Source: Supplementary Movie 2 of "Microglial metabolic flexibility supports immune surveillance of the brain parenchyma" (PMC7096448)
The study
The authors image microglia, the immune cells of the brain, in living mice and in acute mouse brain slices, and test which nutrients they use and how their behaviour depends on glucose supply.

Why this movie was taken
It follows microglia in an acute hippocampal slice (CA1 stratum radiatum, about 150 µm deep, 32 °C) from an adult CX3CR1-EGFP/+ mouse, in which microglia express EGFP (shown white on black). Two-photon time-lapse, single panel; the methods describe projected z-stacks of about 30 µm depth with 2 µm steps. One frame per minute for 75 min, after an opening title card. The bath solution (aCSF, 10 mM glucose) is switched at minute 15 to aCSF with no glucose (sucrose instead); an "Aglycemia" label is seen in the last frame. No clock or scale bar is visible in the two frames checked; the field is 110 × 118 µm. The file has some repeated frames.

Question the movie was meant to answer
What do microglial processes and cell shape do before and after glucose is removed, and does their movement differ between the two periods?

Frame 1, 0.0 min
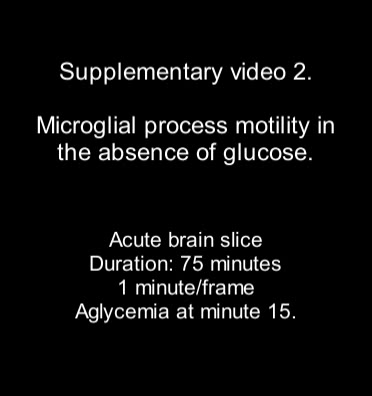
Microglia are the brain's resident immune cells. Each keeps a small soma more or less in place while branched processes continually extend and retract through the surrounding neuropil, here the dendrites, synapses and astrocytes of CA1 stratum radiatum. Other work shows that this surveillance depends on actin remodelling and on resting potential, which THIK-1 potassium channels help set, while P2Y12 receptors steer processes toward ATP or ADP released by injured cells. Actin turnover and ion pumping both consume ATP, so surveillance needs a steady fuel supply. Because the CX3CR1 promoter drives EGFP that fills the cytoplasm, the reporter will show cell shape and movement, but not ATP or metabolic flux.

The experiment removes bath glucose at minute 15, with sucrose replacing it to maintain osmolarity. If microglia rely on glucose alone, processes should slow or withdraw as reserves run down; if they can oxidise other substrates, such as glutamine or fatty acids, movement could continue. Glucose will wash out of the tissue gradually, and starved neurons and astrocytes could also signal to the microglia, so any change need not originate within them.

This opening frame is only a title card announcing that design; no cell is visible yet, so their baseline state remains unknown.

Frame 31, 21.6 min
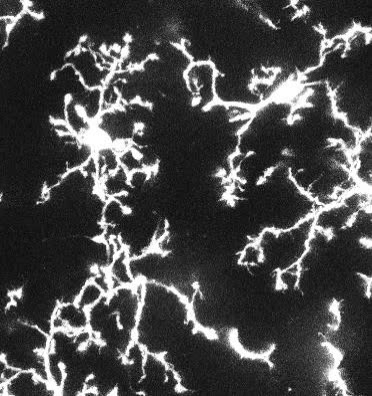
The microglia are in a ramified, surveying form. Two somata sit well apart in the stratum radiatum, each sending out long branched processes. A right-hand arbor enters from a cell at the edge of the field, and a lower-left arbor radiates from a branch point where no soma is yet clear, so its cell body probably lies outside the imaged depth. Their branches divide the neuropil into largely separate territories, with the upper-left cell's processes reaching the edge of the lower-left arbor. None of these cells has rounded up or become amoeboid, so slicing has not pushed them into that state. EGFP fills many swollen tips and a few hair-thin, filopodia-like extensions; in other work both belong to actively remodelling processes, but one still image cannot show their speed. Isolated bright pieces are probably branches whose connections lie outside the imaged depth rather than fragments.

This is the first image of the recording, because the title card fills everything before it. At one image per minute it lies about fifteen minutes before glucose is removed, so it is the true glucose baseline and the reference for any later retraction or slowing.

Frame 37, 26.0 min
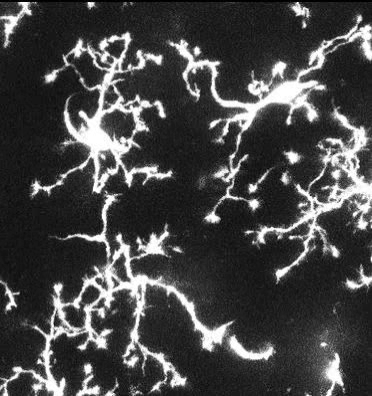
The microglia are actively surveying: their somata hold position while distal branches are rebuilt within minutes. The upper-right cell turns a compact cluster of tips on its descending process into an open fork, advancing two swollen ends several micrometres into unoccupied neuropil; the fork then holds. The right-hand arbor lengthens a fine filopodium-like stub until it appears to reach its own neighbouring branches, while an adjacent branch shortens. Another hair-thin extension, between the two left-hand arbors, thickens into a sturdier process, as if stabilised.

Gaps also open between the left-hand arbors and between the upper-right and right-hand cells, probably through retraction, although branches leaving the imaged depth could look similar. Because growth and withdrawal occur together, with no shared target, this looks like routine patrol rather than convergence on an injury signal. Local actin assembly and disassembly probably drive it.

Glucose is still in the bath, with about nine minutes left before the switch, so these six minutes establish mobility before deprivation rather than independence from glucose.

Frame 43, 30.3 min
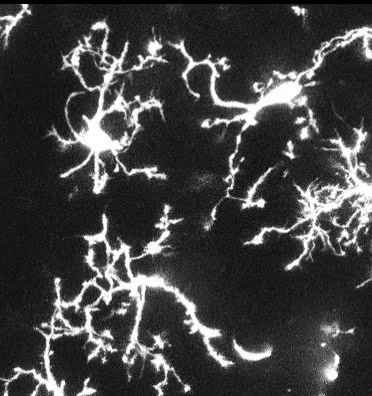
The microglia keep rebuilding their branches around stationary somata, still without a common target. The upper-left cell withdraws its lower-left process toward the soma while sending out a new branched one just above it. The lower-left arbor pulls down its upright process as a neighbouring branch climbs, and its long curved process grows a second terminal branch. The thin side branch on the upright process, which I had called stabilised, is largely gone within about two minutes, so thickening did not predict survival.

The right-hand arbor takes down the long connection seen earlier, then bristles with fine filopodia. In other work, raised cAMP favours filopodia over larger processes, so local signalling could explain this. The upper-right cell's fork meets a thickening process of uncertain origin; projected depth means they may only overlap.

Roughly a quarter of the imaged cell area is gained or lost each minute, with losses only slightly ahead of gains, so there is no slowing or collapse. This is the last stretch of the glucose baseline, about three minutes before the switch, and sets the pace against which later movement can be judged.

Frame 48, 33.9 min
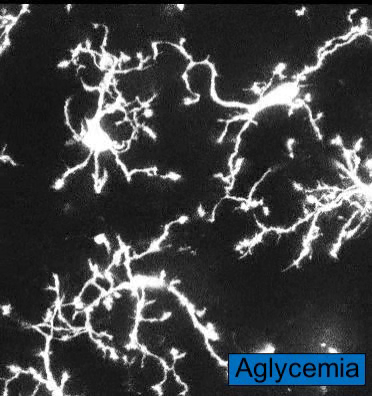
The microglia enter glucose withdrawal still actively surveying. The "Aglycemia" label appears after exactly fifteen one-minute images, as planned, so everything before it was baseline and this moment lies about two minutes after the bath was switched.

Growth spans the switch. The lower-left arbor's descending process raises a small spur before the label, and afterwards this continues into a side branch with a swollen tip. The upper-right cell extends its leftward process until it appears to meet the upper-left cell's arbor, although projection could hide a depth gap. Withdrawal continues too: the upper-left cell has largely lost its leftward branch, a loss already under way before the label, and a side protrusion on the lower-left arbor's long curved process lengthens, then shortens.

The right-hand arbor has fewer fine filopodia and more thick, blunt branches, perhaps through altered actin or cAMP signalling. However, one minute after the label many branches across the field change in a single step, probably a shift in imaged depth, so that apparent switch and the sudden lengthening of some branches need caution. Bath glucose probably has not yet cleared from this depth, and cellular reserves may remain, so persistent motility does not yet demonstrate use of another fuel.

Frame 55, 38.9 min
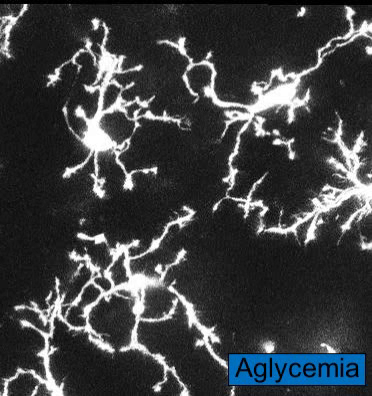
The microglia keep surveying from two to nine minutes after the switch, with growth still matching withdrawal. The upper-left cell gathers branches beside its soma into a cluster, then sends out a long process toward the upper-right cell; its lower-right process first lengthens, then draws back by roughly 10 µm in about three minutes. The lower-left arbor lengthens and curves its new side branch and raises another beside its soma.

Neighbours meet at several borders. The upper-right cell pulls its leftward process back from the upper-left arbor, so their apparent meeting was brief. A branch from the right side of its soma and an upper branch of the right-hand arbor grow together, appear to meet for a minute or two, then both withdraw. Its descending process then extends to the right-hand arbor's lower process, whose tip cluster there has thinned and drawn back; projection leaves true contact uncertain. Such short encounters fit neighbours patrolling shared borders. The right-hand arbor also shortens lower branches, which looks like redistribution rather than collapse.

New outgrowth implies that actin assembly is still being fuelled, but remaining tissue glucose or cellular reserves could supply it, so a switch to other substrates is not yet shown.

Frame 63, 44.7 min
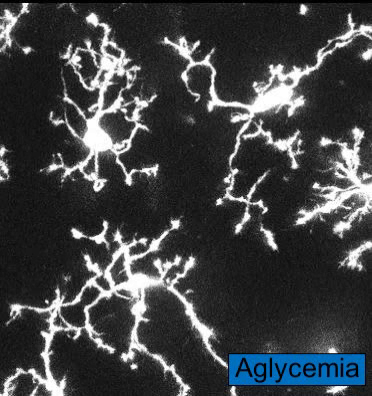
The microglia are still remodelling briskly about seventeen minutes into glucose withdrawal, with no sign of stalling or rounding. The right-hand arbor pulls its long process about 10 µm back from the upper-right cell's descending process, trailing a thin thread that later disappears. The upper-right cell's tip there swells into a bulb, then lengthens into the vacated neuropil on a link too faint to follow throughout. Their meeting was therefore brief too, lasting about four minutes. Withdrawal may have freed the space, but the sequence does not prove that one cell repelled the other.

The upper-left cell quickly loses its new process toward the upper-right cell, yet rebuilds upper branches into loops and sprouts new tips below its soma. The lower-left arbor takes down the curved side branch grown across the switch, while the upper-right cell forms a denser tuft below its soma.

Such balanced turnover suggests ATP still supports actin remodelling. Residual glucose becomes a less comfortable explanation with time, but remaining reserves and alternative fuels cannot be separated here.

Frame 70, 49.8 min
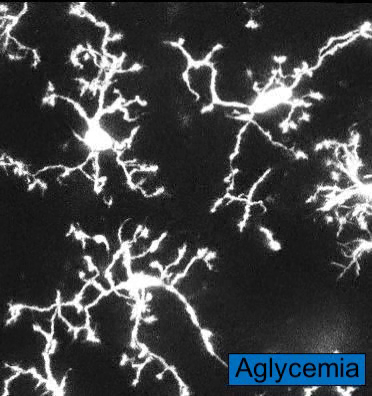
The microglia still survey vigorously about twenty-four minutes into glucose withdrawal, with somata in place and growth set against loss. The upper-left cell takes down the long, thin loop on its left side and puts out a shorter branch with a swollen tip. Its lower-left process extends within a couple of minutes to material at the field edge, probably an unseen neighbour's branch, although projection may only overlay them.

The upper-right cell strips the tuft below its soma down to one slender process while sprouting new branches beside the soma; the lower-left arbor lengthens an upper branch and adds side twigs.

The right-hand arbor shortens its thick lower process by several micrometres and frays into fine filopodia, as does the branch below it. The earlier blunt, filopodia-poor state was therefore reversible, not progressive starvation. Selective remodelling implies that actin assembly remains fuelled, but does not identify the fuel.

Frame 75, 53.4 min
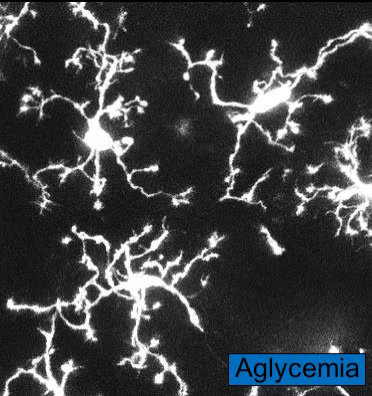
The microglia are still patrolling about twenty-nine minutes into glucose withdrawal, with no rounding, beading or net loss of arbor. The upper-right cell's lower-right process and the right-hand arbor's upper branch grow toward each other, nearly meet, then both draw back within a few minutes. Mutual withdrawal fits the border encounters seen earlier, and contact-dependent repulsion is possible, though projection leaves touching unproven.

The right-hand arbor then pushes branched tips leftward from its middle, while the filopodia-bearing branch at its lower edge disappears. The upper-right cell dismantles the lower arm of its crossed terminal branch over two or three minutes.

The upper-left cell prunes twigs from its lower-right process while extending its tip several micrometres, and spreads a lobed tip cluster leftward. The lower-left arbor shortens its long curved process by roughly 10 µm, leaving a faint thread, probably a retraction fibre.

Sustained growth alongside pruning argues against an ATP shortage severe enough to halt actin remodelling, and makes alternative fuel use more plausible, but does not show it directly.

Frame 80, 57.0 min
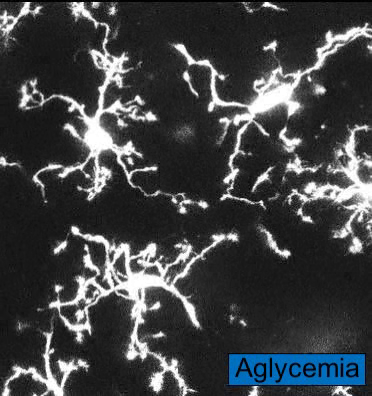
The microglia are still trading branches about thirty-four minutes into glucose withdrawal. The lower-left arbor withdraws its leftward process by roughly 12 µm, losing the swollen tip before most of the shortening, while its upper-right branch advances about 5 µm. The right-hand arbor builds a broad, lobed tip cluster toward the upper-right cell, which meanwhile loses its rightward branch and thins its upright process to a thread.

The upper-left cell advances its lower-right process toward the upper-right cell's descending branch, stops about 4 µm short and edges back, so this advance ends without a visible meeting. At the field edge, the other branch withdraws from its lower-left process, supporting a separate neighbour there. A faint thread transiently joins an isolated piece to the upper-right cell's terminal, supporting thin or out-of-depth links rather than fragmentation.

With this much new outgrowth, actin assembly is evidently still fuelled. A switch to other substrates fits, but EGFP cannot distinguish it from remaining reserves.

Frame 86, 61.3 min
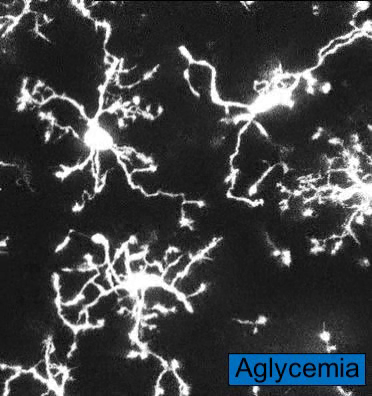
The microglia are still remodelling about forty minutes into glucose withdrawal, with no sign of slowing. The upper-right cell steadily draws in the branch hanging from its soma's right side, losing roughly 10 µm over four or five minutes.

The right-hand arbor dismantles its hooked upper branch and trades its broad, lobed tips for many finer ones, a second swing toward thin extensions that fits reversible actin control. The upper-left cell shortens its lower-left process but grows a neighbouring stub into a branched process, sends a new branch outward above, and turns the tip of its lower-right process toward the lower-left arbor. That arbor raises a side branch while its long curved process shortens. One of its upper branches thins to a thread behind a swollen bulb, probably a local retraction rather than beading.

The slanting piece left from the upper-right cell's crossed terminal branch now appears to meet the right-hand arbor for about a minute or two, so its owner is uncertain; it is not the piece that was joined by a thread.

Sustained branch building implies continuing ATP supply, but still does not identify the fuel.

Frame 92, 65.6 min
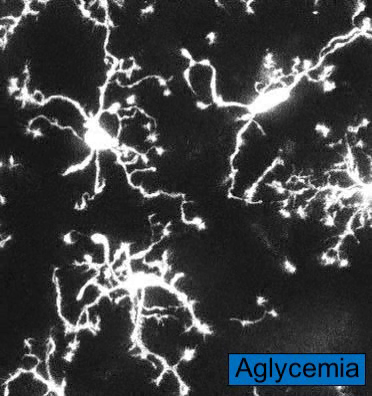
The microglia redirect whole branches about forty-six minutes into glucose withdrawal, showing that growth has not given way to net retraction. The lower-left arbor steadily draws in its long upper-right branch by roughly 15 µm, leaving a stub, while its neighbouring long curved process advances about 8 µm and spreads a spiky tip. It also sends a new branch up toward the upper-left cell and extends slender twigs from its descending process. Such reciprocal changes could reflect branches sharing actin or membrane, though independent control is equally possible. The thread behind the swollen bulb persists without spreading, which still favours local retraction over beading.

The upper-left cell reshapes its compact right-hand cluster into longer curved branches and extends one to the left, but loses its lower-left tip. The upper-right cell bends a side branch nearly back to its own process and thins the remnant under its soma.

Simultaneous building and dismantling in several cells implies that ATP supply still meets demand. Use of another fuel is increasingly plausible, but unmeasured here.

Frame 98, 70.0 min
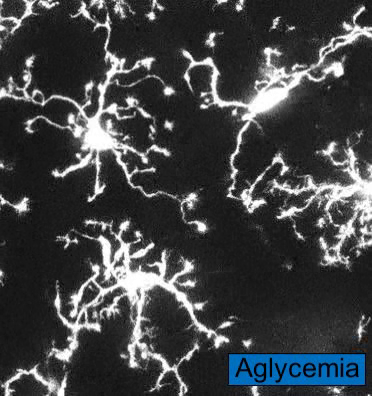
About fifty-two minutes into glucose withdrawal, the microglia still patrol briskly around fixed somata. The lower-left cell's right-hand process reaches one of its own branches from the descending process; the two form an apparent bridge for about a minute, then separate. The right-hand process then advances outward and sprouts side branches, while the other pulls back. This could reflect self-avoidance, which would spread coverage, though projection leaves contact unproven.

The same cell's new branch toward the upper-left cell lengthens as a thread and holds for a few minutes. It then vanishes within one minute, as many other branches across the field change at once; a small shift in imaged depth is likely, so its withdrawal is uncertain. Two side twigs shorten stepwise into the descending process before that. The thread-linked bulb I read as local retraction now sprouts fine branches, so it was a living, growing tip.

The upper-left cell extends its leftward process to the field edge. The right-hand arbor appears to trade several swollen leftward tips for slender branches and a denser mesh below, partly across the same step.

Such late regrowth shows actin assembly remains fuelled. It fits metabolic flexibility, but neither ATP nor the fuel is measured.

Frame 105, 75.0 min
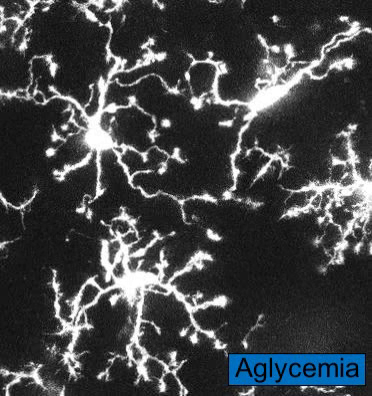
The microglia end the recording, about fifty-nine minutes into glucose withdrawal, still ramified and rebuilding branches around fixed somata. The lower-left cell lengthens two right-hand side branches into lobed or swollen tips and shapes its upper branches into loops. Its thread-linked tip collapses to a small bulb on a fading thread, so the regrowth I noted there was short-lived. About four minutes before the end, whole branches appear or vanish across the field in a single minute, most likely a shift in imaged depth; the slender process returning below the upper-right soma and some of the twigs lost below the lower-left soma therefore need not be growth or retraction.

After that step, the upper-left cell advances its lower-right process about 5 µm in three minutes toward the upper-right cell's descending branch, stopping within about a micrometre. A narrow gap remains and widens slightly in the last minute, so no contact is shown. The upper-right cell also appears to grow a spiky side branch, and the right-hand arbor lengthens upward.

Neither shape nor motility has visibly failed since baseline: about a quarter of the imaged cell area still changes each minute, as before the switch. ATP supply probably still supports actin remodelling. That fits use of non-glucose fuels, but excluding reserves would require blocking those pathways.

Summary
Microglia survey the brain by holding their somata in place while actin remodelling, which costs ATP, extends and retracts their branches. EGFP shows shape, not fuel use. The title card fills everything before 21.6 min; the tissue is then followed in 75 images, one per minute. Glucose is removed after fifteen of them, between 31.7 and 33.9 min, so 33.9, 49.8 and 75.0 min lie about 2, 24 and 59 min after the switch. Ramified cells balance growth against withdrawal with no common target from 21.6 to 30.3 min, and side-branch growth continues across the switch. From 38.9 to 53.4 min neighbours repeatedly approach and pull back, and the right-hand arbor swings between blunt and filopodia-rich tips. From 57.0 to 70.0 min whole branches are dismantled while others are built. At 75.0 min the somata remain in place, the upper-left cell reaches further than at 30.3 min, and no cell has rounded or collapsed. ATP supply therefore probably still supports remodelling for an hour, from non-glucose fuels or remaining reserves. Three abrupt field-wide steps, just before 33.9, 70.0 and 75.0 min, are probably depth shifts, not cell behaviour.

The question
Before glucose removal, processes extend, branch and retract around fixed somata (21.6–30.3 min). Afterwards they do the same (33.9–75.0 min), and the cells stay ramified. Movement does not slow: about 26% of imaged cell area is gained or lost per minute in baseline, 25% in the first fifteen minutes without glucose and 27–28% later, leaving out the abrupt steps. The same measure falls by about 40% in the study's movie where EGCG is added during aglycemia, so a loss of that size would have shown here. The clearest comparison is 30.3 with 49.8, 61.3 and 75.0 min: distal branches differ in every frame, yet the arbors remain extensive. The movie answers the question for this slice, but it is one slice with a short baseline, and projected area can miss changes in depth. It cannot identify the replacement fuel or exclude residual glucose. Other authors cite glutamine and fatty acids as alternative fuels for microglial scanning without glucose (PMC10505217).

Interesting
1. The upper-right cell keeps its bent leftward trunk and a paired-strand process from 21.6 to 75.0 min while tips turn over. Microtubules may stabilise such trunks; in hippocampal slices, depolymerising them left short-term surveillance intact while blocking actin polymerisation nearly abolished it (PMC12993954), so they are probably not needed for tip movement. Persistence is fairly certain, mechanism speculative; test by labelling microtubules live and following trunks for an hour after depolymerisation.

2. Neighbours often withdraw after meetings or near-meetings (38.9, 44.7, 53.4 min), and branches of the lower-left cell separate after apparent self-contact (70.0 min). Contact repulsion could spread coverage, but processes also stop or turn back without a visible meeting (57.0 min), as chance turnover would produce. How microglia keep separate territories is still poorly understood (PMC12157663). Confidence is low because projections hide depth; test with two-colour, depth-resolved imaging and comparison with chance retractions.

3. The right-hand arbor loses fine filopodia by 33.9 min and regains them at 49.8 min, then switches from broad, lobed tips to finer ones by 61.3 min. Local cAMP could drive this. Confidence in the later switching is moderate; the first loss coincides with a probable depth shift. Confidence in the cause is low; test with a cAMP sensor and local photoactivation, in constant glucose too.

